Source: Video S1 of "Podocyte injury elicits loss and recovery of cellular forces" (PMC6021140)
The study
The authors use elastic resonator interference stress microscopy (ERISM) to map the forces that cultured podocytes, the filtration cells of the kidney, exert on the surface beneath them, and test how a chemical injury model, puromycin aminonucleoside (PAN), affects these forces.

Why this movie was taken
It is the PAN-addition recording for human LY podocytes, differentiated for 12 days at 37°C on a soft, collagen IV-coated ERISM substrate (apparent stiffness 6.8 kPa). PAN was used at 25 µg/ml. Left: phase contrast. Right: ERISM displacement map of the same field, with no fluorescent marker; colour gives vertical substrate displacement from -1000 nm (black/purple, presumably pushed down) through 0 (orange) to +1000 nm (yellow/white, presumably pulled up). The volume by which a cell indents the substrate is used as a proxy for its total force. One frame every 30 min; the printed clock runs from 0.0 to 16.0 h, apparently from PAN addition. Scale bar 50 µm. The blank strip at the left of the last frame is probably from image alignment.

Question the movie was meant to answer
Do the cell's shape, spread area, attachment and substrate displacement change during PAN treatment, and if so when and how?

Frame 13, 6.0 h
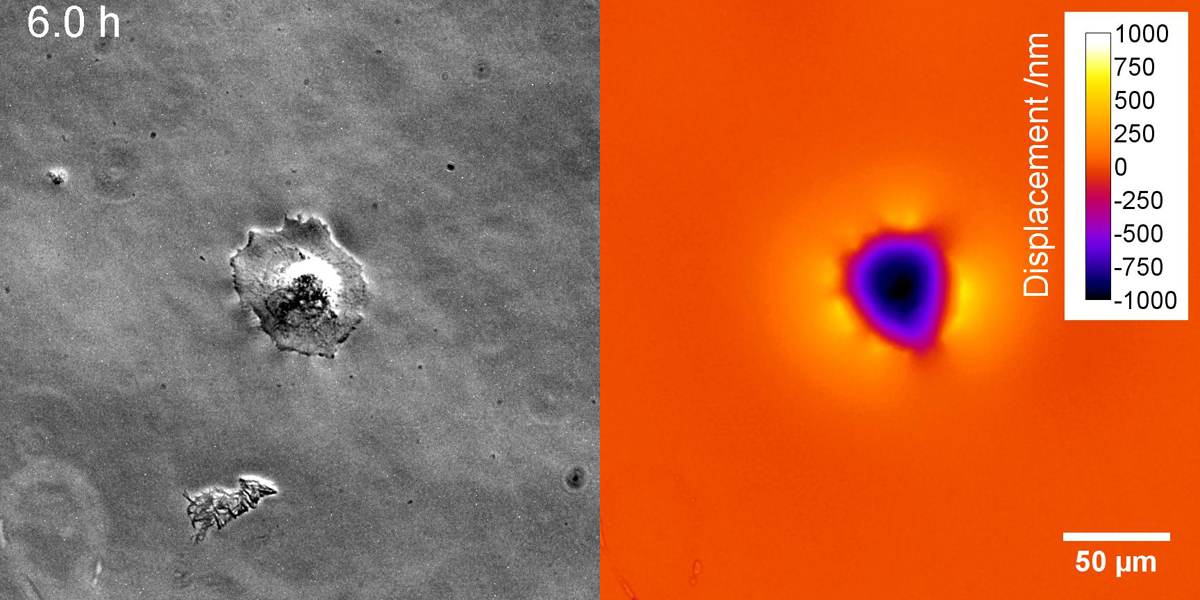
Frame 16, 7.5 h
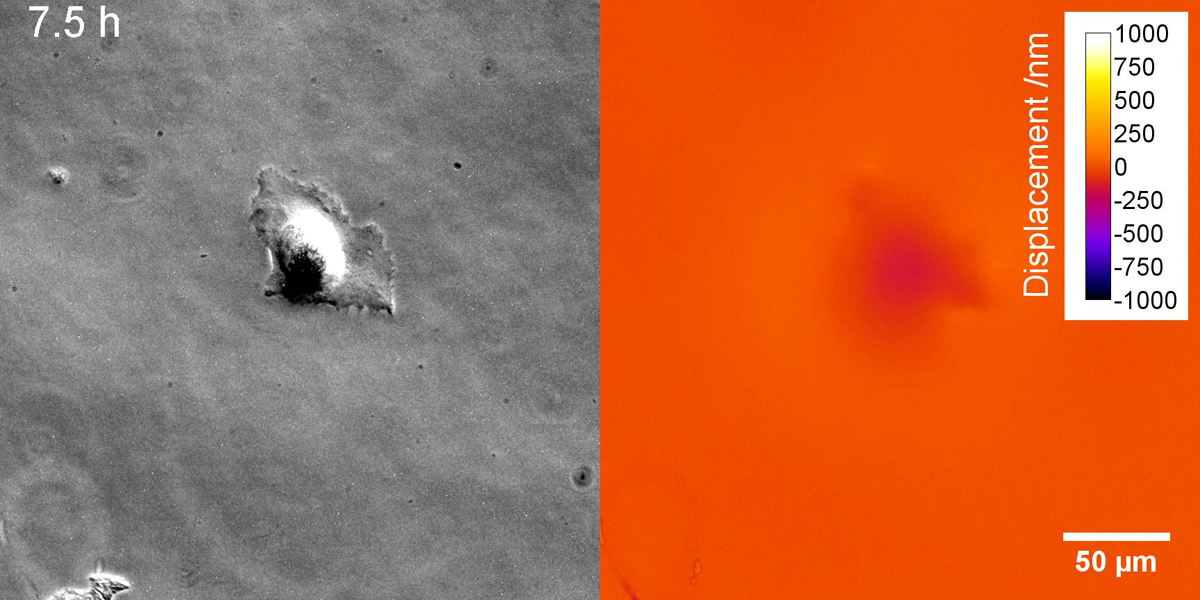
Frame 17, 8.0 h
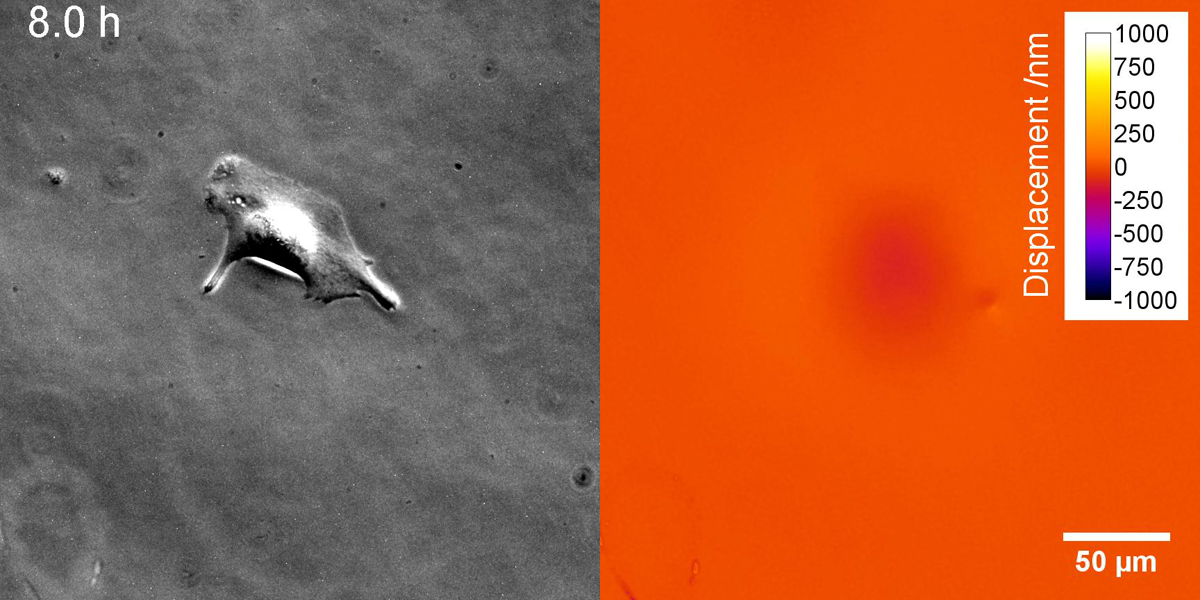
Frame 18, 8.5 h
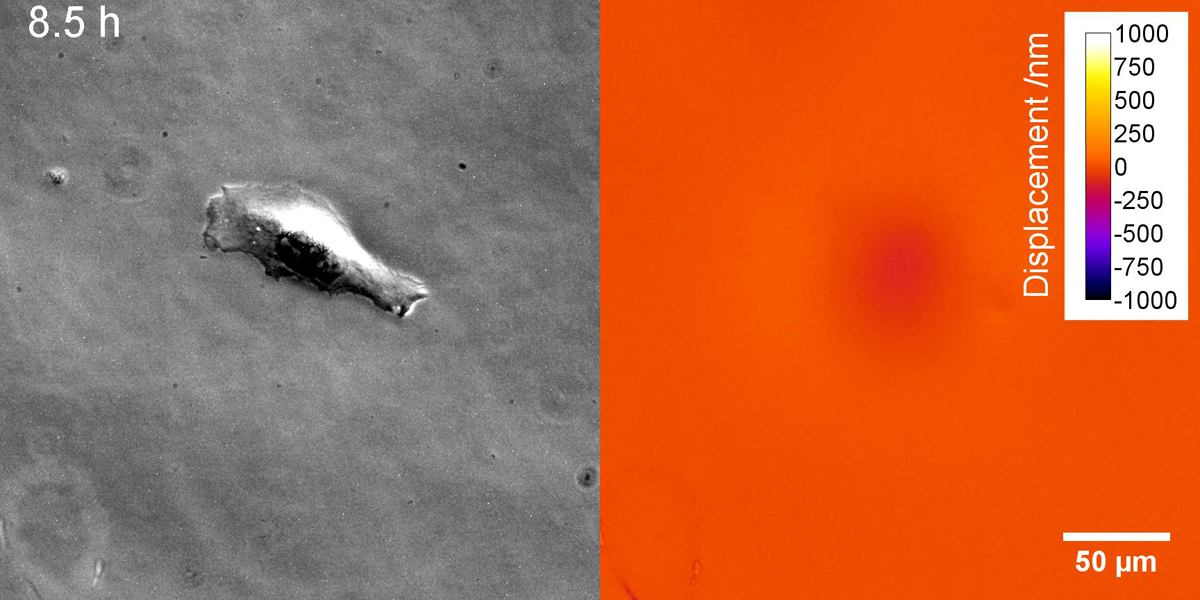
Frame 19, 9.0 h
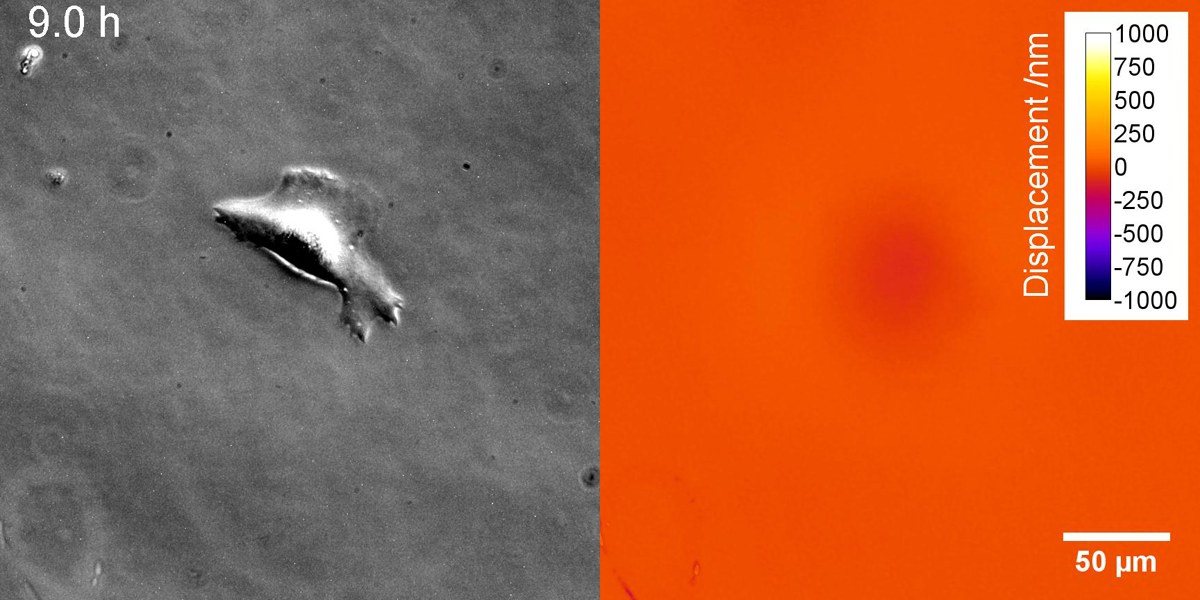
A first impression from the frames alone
After a long delay, the pit floor falls by similar fractions while its footprint and rim spots outlast its depth. Seen: from 6.0 to 7.0 h the pit floor goes from at least -1000 nm to about -500 and then -250 nm, reaching roughly -150 nm at 7.5 h. At 6.5 h the pit is broad, squarish and sharply bounded, with lifted spots still at its edge; the footprint shrinks later. Inference: this resembles first-order decay with a half-time near 30 min after about 6 h of maintained force, as if contractility were switched off within the cell while peripheral adhesions still held. Sequential adhesion failure would more likely have broken the rim piecemeal or shrunk the footprint first. Slowing at the end is expected if residual gel deformation sets a floor, and the clipped start leaves few points for a fit.

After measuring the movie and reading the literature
Injured podocyte stops pulling before it shrinks
About six hours after a kidney-injury chemical is added, this podocyte's inward pull collapses within about an hour while the cell stays spread and attached; the paper already reports and plots this order, and the pull spots at the cell edge do not outlast the pit as the first reader thought.

The tests that would name the cause, myosin or integrin inhibitors and staining at 6-7.5 h, do not exist in these movies. What follows is timing, from one human cell and one mouse cell that I measured.

A podocyte on a soft gel pulls its edges inward and upward and presses a pit beneath its body. Inverting the colour scale confirms the main sight. Depth goes from about -1000 nm at 6.0 h to -532, -242 and -157 nm at 6.5, 7.0 and 7.5 h. The outline meanwhile grows from about 3460 to 4010 um2 by 7.0 h, and retraction comes only after that. An earlier dip at 1.0 h is a useful contrast: volume fell about 39% but the footprint shrank with it.

Three parts of the reading fail. Force was not held to 6 h: it peaked at 5.0 h and was falling under the clipped display. Rim spots do not outlast depth: rim lift is 18% at 7.0 h against 24% for depth, the lobes wander, and fine rim texture is already lower at 6.0 h than in any of the 12 earlier frames. "Similar fractions" holds only for raw depth: a smooth dent stays behind as the cell walks off it, and subtracting a residual makes the decay accelerate.

In mouse movie S3, depth falls smoothly at 10 min sampling while the relative footprint holds; a fixed -50 nm footprint does shrink. Washout movie S2 is not a clean mirror: the cell mostly contracts just before force jumps, with one 30 min step at steady area.

Cell-wide loss of tension fits best, but rim-wide weakening of adhesion stays open. PAN lowers RhoA and, later, shortens focal adhesions; ROCK inhibition itself loosens zyxin. The rim-texture drop before the depth fall leans toward adhesion.

The paper has the core. Its text says force nearly vanishes while cells stay attached and that the two are separable. Fig. 5B and 5D plot volume and area for this very cell, so force-before-area can be read there; three of four human cells do not shrink during their force fall and one is mixed, and the red cell falls much more slowly. Mouse plots show most area loss after force loss, with partial overlap in two cells.

What remains is small: rim timing in one cell, and a dent that makes part of this cell's late "remaining force" probably gel memory, an inference from its immobility. I score it low: sound at its core, already in the source, over-read in kinetics and rim.

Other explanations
(1) Adhesion or clutch weakening all round the rim without edge retraction, about 28%. For: rim texture falls between 5.5 and 6.0 h, before the fast depth loss; vinculin is still localised but reduced (fig. S6 at 9 h); PAN shortens focal adhesions at 48 h (PMC9296604). Against: outline keeps spreading to 7.0 h. Tension loss also loosens adhesions, so this movie cannot separate the two. (2) Piecemeal detachment driving the main fall, about 4%. For: at 7.0 h the lower-left edge is concave and at 7.5 h the footprint follows retracting corners. Against: volume had already fallen by about 68% at 7.0 h. (3) Viscoelastic substrate lag sets the fast fall, about 2%; but very likely explains the slow tail, since the smooth pit is stationary and the cell leaves it. (4) Ordinary fluctuation, about 1%: this cell lost about 39% of volume in 30 min at 0.5-1.0 h, but the footprint shrank too (1474 to 991 um2) and force returned; untreated LY cells oscillate by only 15%. (5) Display or focus artefact: rejected, background stays near zero.

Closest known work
PMC6021140 (source, opened) is the nearest: same cell, same force loss with continued attachment, volume and area both plotted. Left as new: only rim-versus-depth timing and the residual dent. PMC3572151 (opened, passages): PAN reduces RhoA amount and activity in human podocytes; a contractile route, no live force map. PMC9296604 (opened, passages): PAN 30 ug/ml for 48 h shortens paxillin focal adhesions; supports the adhesion rival, much later and in fixed cells. PMC8112686 (opened, passages): ROCK inhibition dissipates tension and speeds zyxin unbinding; other cells. PMC8196160 (opened, passages): indented volume as force proxy; nifedipine promptly cuts cardiomyocyte force; other cell and drug. Other hits seen as search openings only.

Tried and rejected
First-order law: three informative steps, clipped start, ratios depend on the residual. Uniform scaling of the map: moderate fit only. Whole-window high-pass sums include core curvature and clip edges; replaced by the rim-band measure. S2 as a mirror image at constant footprint, claimed in my first draft: withdrawn as a general claim. The S2 outline fell 5501 to 3604 um2 at 9.0-9.5 h while depth rose only from -54 to -94 nm, then stayed 3604-3761 at 9.5-10.0 h while depth rose to -338 nm; Fig. 5D also shows the green cell shrinking at force return. Only that one 30 min step fits. Automatic areas after 12 h in S1 are unreliable (blank strip, flat edges). The 30%-of-depth footprint after 7.5 h follows the residual dent. The constant maximum near 570 nm in a check is legend leakage.

